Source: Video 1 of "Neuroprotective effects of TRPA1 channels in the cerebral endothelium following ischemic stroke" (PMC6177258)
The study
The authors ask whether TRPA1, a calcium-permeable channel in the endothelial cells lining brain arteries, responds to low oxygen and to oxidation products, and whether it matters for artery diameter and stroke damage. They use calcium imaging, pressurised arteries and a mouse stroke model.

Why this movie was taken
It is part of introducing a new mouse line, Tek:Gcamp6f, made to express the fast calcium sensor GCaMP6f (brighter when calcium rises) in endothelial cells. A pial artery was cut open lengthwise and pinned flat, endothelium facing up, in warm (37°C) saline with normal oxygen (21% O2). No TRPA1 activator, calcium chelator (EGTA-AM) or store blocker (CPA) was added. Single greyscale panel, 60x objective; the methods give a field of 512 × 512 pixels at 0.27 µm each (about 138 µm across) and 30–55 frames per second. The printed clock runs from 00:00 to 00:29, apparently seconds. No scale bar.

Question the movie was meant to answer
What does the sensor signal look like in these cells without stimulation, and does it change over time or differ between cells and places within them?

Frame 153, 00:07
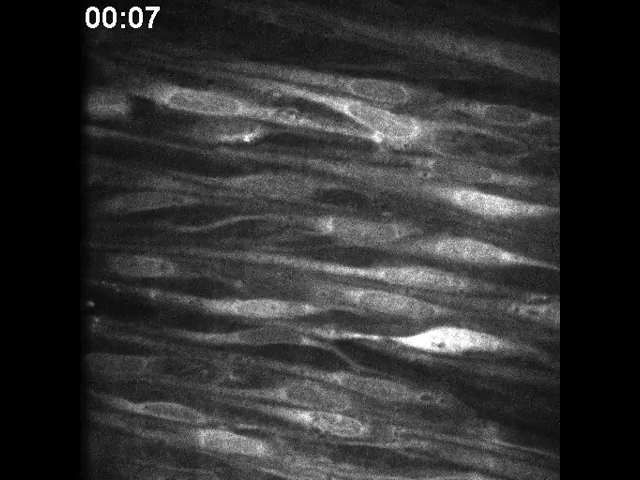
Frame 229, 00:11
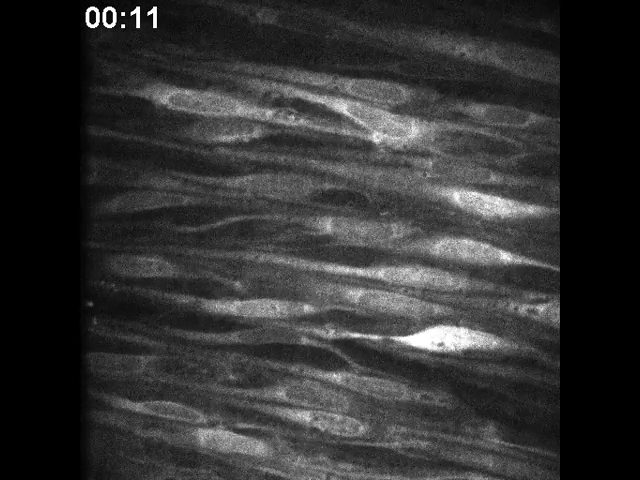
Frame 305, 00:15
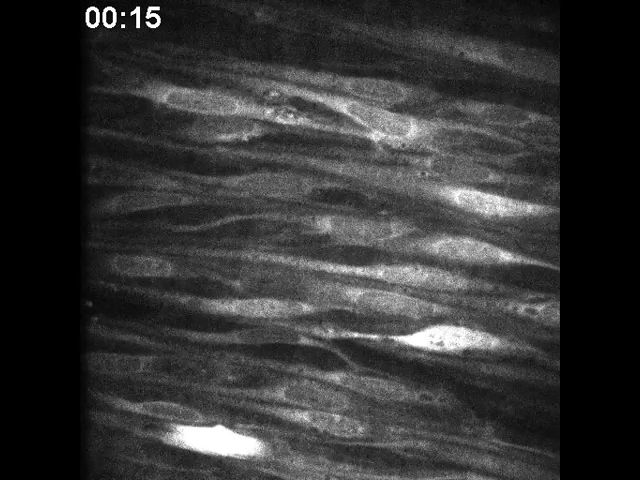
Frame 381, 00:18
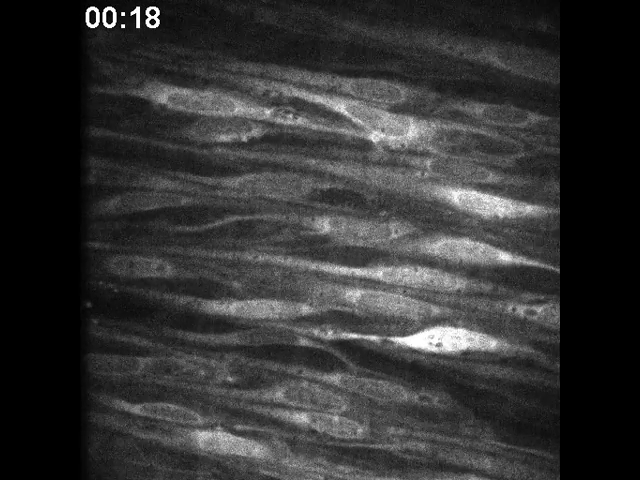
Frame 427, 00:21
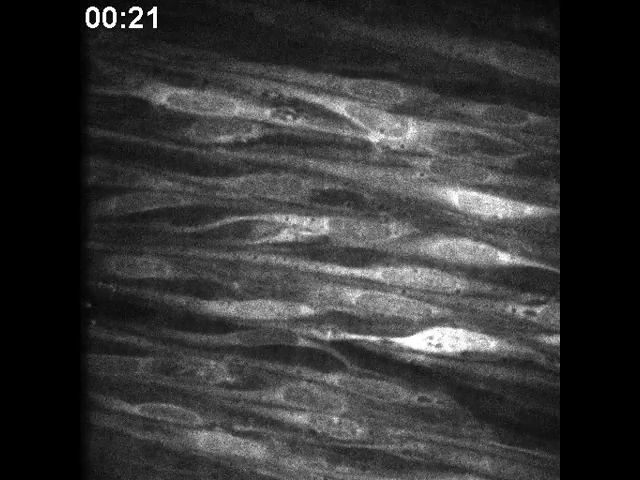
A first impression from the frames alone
Most pole-associated calcium events seem to start at the same end of the nucleus across different cells. Seen: both flares near 00:05, the 00:10 flare, the 00:21 event, the 00:23 refiring and the 00:26/00:29 events lie on the same side of the nuclear region along the vessel axis. The 00:14 event starts at a corner on that side. The clear exception is the 00:22 event, which lights the opposite half of its nuclear outline; the site below an upper-cell nucleus and the cell cut by the field edge cannot be classed. Known: endothelial cells often orient Golgi, centrosome and associated ER relative to flow. Inference: calcium initiation may be planar-polarised, with release-competent ER or influx channels clustered on one side of the nucleus, and this may survive opening the artery. The notes record poles but never compare their direction. The sample is small, I judged it by eye, and flow direction is unknown.

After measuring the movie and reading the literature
Shared side of calcium flares not established
The named calcium flares do start mostly at the left end of the nucleus, but counted by cell (6 left, 2 right) this is no more than chance would often give, and a second brain-artery field shows an even split, though there are too few cells to rule out a moderate bias.

Endothelial cells in this opened brain artery flash with calcium without stimulation, and several of the largest flashes begin beside the nucleus. The first reader saw most begin at the same, left, end and suggested that initiation is polarised along the vessel.

The decisive tests cannot be made here: flow direction is unmarked, no Golgi or channel label is present, and I was not blind when scoring. The movies can only answer whether there is a common side.

The named flashes are real and start as described. Onset maps place them at the left end of nuclei 23, 16, 21, 25 and 9, with the 00:21 event left of its probable nucleus. But these eight events are six cells; two cells were counted twice. A site the reader set aside fires three times at the lower right of its nucleus. By cell the tally is six left, two right (p=0.29). Counting every event near an outlined nucleus gives seven left, four right and one tied cell (p=0.55), and six, three and three after merging closely spaced firings. Only the largest events keep a lean, five cells to two, not significant. In the one other scoreable cerebral field, cells divide three to four before and seven to nine after 4-HNE. These numbers make a very strong common side unlikely in that field, but with eight to sixteen cells a 75% bias would usually be missed.

The alternative is that each cell has its own preferred place. In the 4-HNE recording, 8 of 13 repeat-firing cells kept strictly to one side, some left and some right (p=0.0004 after merging). In Video 1 it was 4 of 7 (p=0.23; it had looked significant before merging), in Video 7 2 of 3 (p=0.057), and two of six nuclei changed side between Videos 7 and 8. So private sides hold for some cells and are not a rule. Repeated firing from single sites is already published for rat mesenteric endothelium.

Whether sites lie where a cell's cytoplasm is brighter depends on illumination correction and recording, so it is only a lead. Nuclei overall show no left-right brightness bias, which counts against a tilted view hiding one side.

The source paper reports event frequency, sites and spread; I found no side-of-nucleus analysis in the passages, figures and supplements opened. Downstream calcium entry in aortic cells and upstream Golgi are known. A proper test needs many fields with marked flow and visible borders, each cell counted once.

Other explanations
(1) Moderate true shared bias of initiation, about 15%: for, 6 of 8 hand-scored cells and 5 of 7 cells with events >=600 px in Video 1; against, 7 left and 8 right cells in Video 8; power is too low to exclude it. Flow polarity as its cause is a subset and wholly untested. (2) Initiation follows the side with more perinuclear cytoplasm, ER or sensor, about 30% as a contributor, compatible with the main account. For: Video 8 raw baseline, 13 of 16 cells agree with the brighter side, rho -0.69, p=0.003; Video 1 flattened baseline, events >=300 px, 9 of 10 cells, rho -0.85, p=0.002. Against: Video 1 raw 6 of 10 (p=0.55) and 6 of 11 for all sizes (p=0.49); Video 1 flat all sizes 8 of 11 (p=0.27); Video 8 flat 9 of 16 (p=0.65) and 7 of 14 (p=0.89); Video 7 4 of 7 raw, 3 of 7 flat, and 1 of 4 for >=300 px. Brighter areas are also easier to detect. (3) Tilted focus or uneven light as the whole cause, about 10%. For: median baseline rises from 33 at the left to 84 right of centre. Against: 13 of 22 nuclei brighter on the left, Wilcoxon p=0.54, so neither side is systematically hidden; focal depth itself was not measured. (4) Noise or drift making the flares, under 2%: they are large and last many frames.

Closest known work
Nearest for what survives: PMC6341391 (opened by keyword): spontaneous events in en face rat mesenteric endothelium arise repeatedly from single initiation sites and persist without external calcium. Same: repeat firing from a cell's own site. Differs: artery, dye; no side-of-nucleus score in passages read. Nearest for the reader's idea: PMC11213468 (opened by keyword): in aortic endothelium under high laminar flow, caveolin-1 domains sit at the downstream cell end and TRPV4 calcium entry is localized there. Differs: membrane entry at the cell end with known flow. PMC3798183 (opened by keyword): Golgi and centrosome upstream of the nucleus in mouse carotid and aorta; no calcium-event sites in passages read. Source PMC6177258 (opened): site frequency, no side. Left as new: nothing established; a side-of-nucleus bias in cerebral endothelium would be new if proven.

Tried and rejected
Three assignment bands and three size cut-offs: no significant shared side in any. Merging close firings: shared side still absent, and the private-side result lost in Video 1. Baseline brightness as predictor: significant in some settings only. Sparklet Videos 6 and 11: nuclei not clear in averaged images. Mesenteric Video 2: whole-cell flashes, few nuclei. Cell borders are not visible, so ownership is approximate; only every second frame was available.

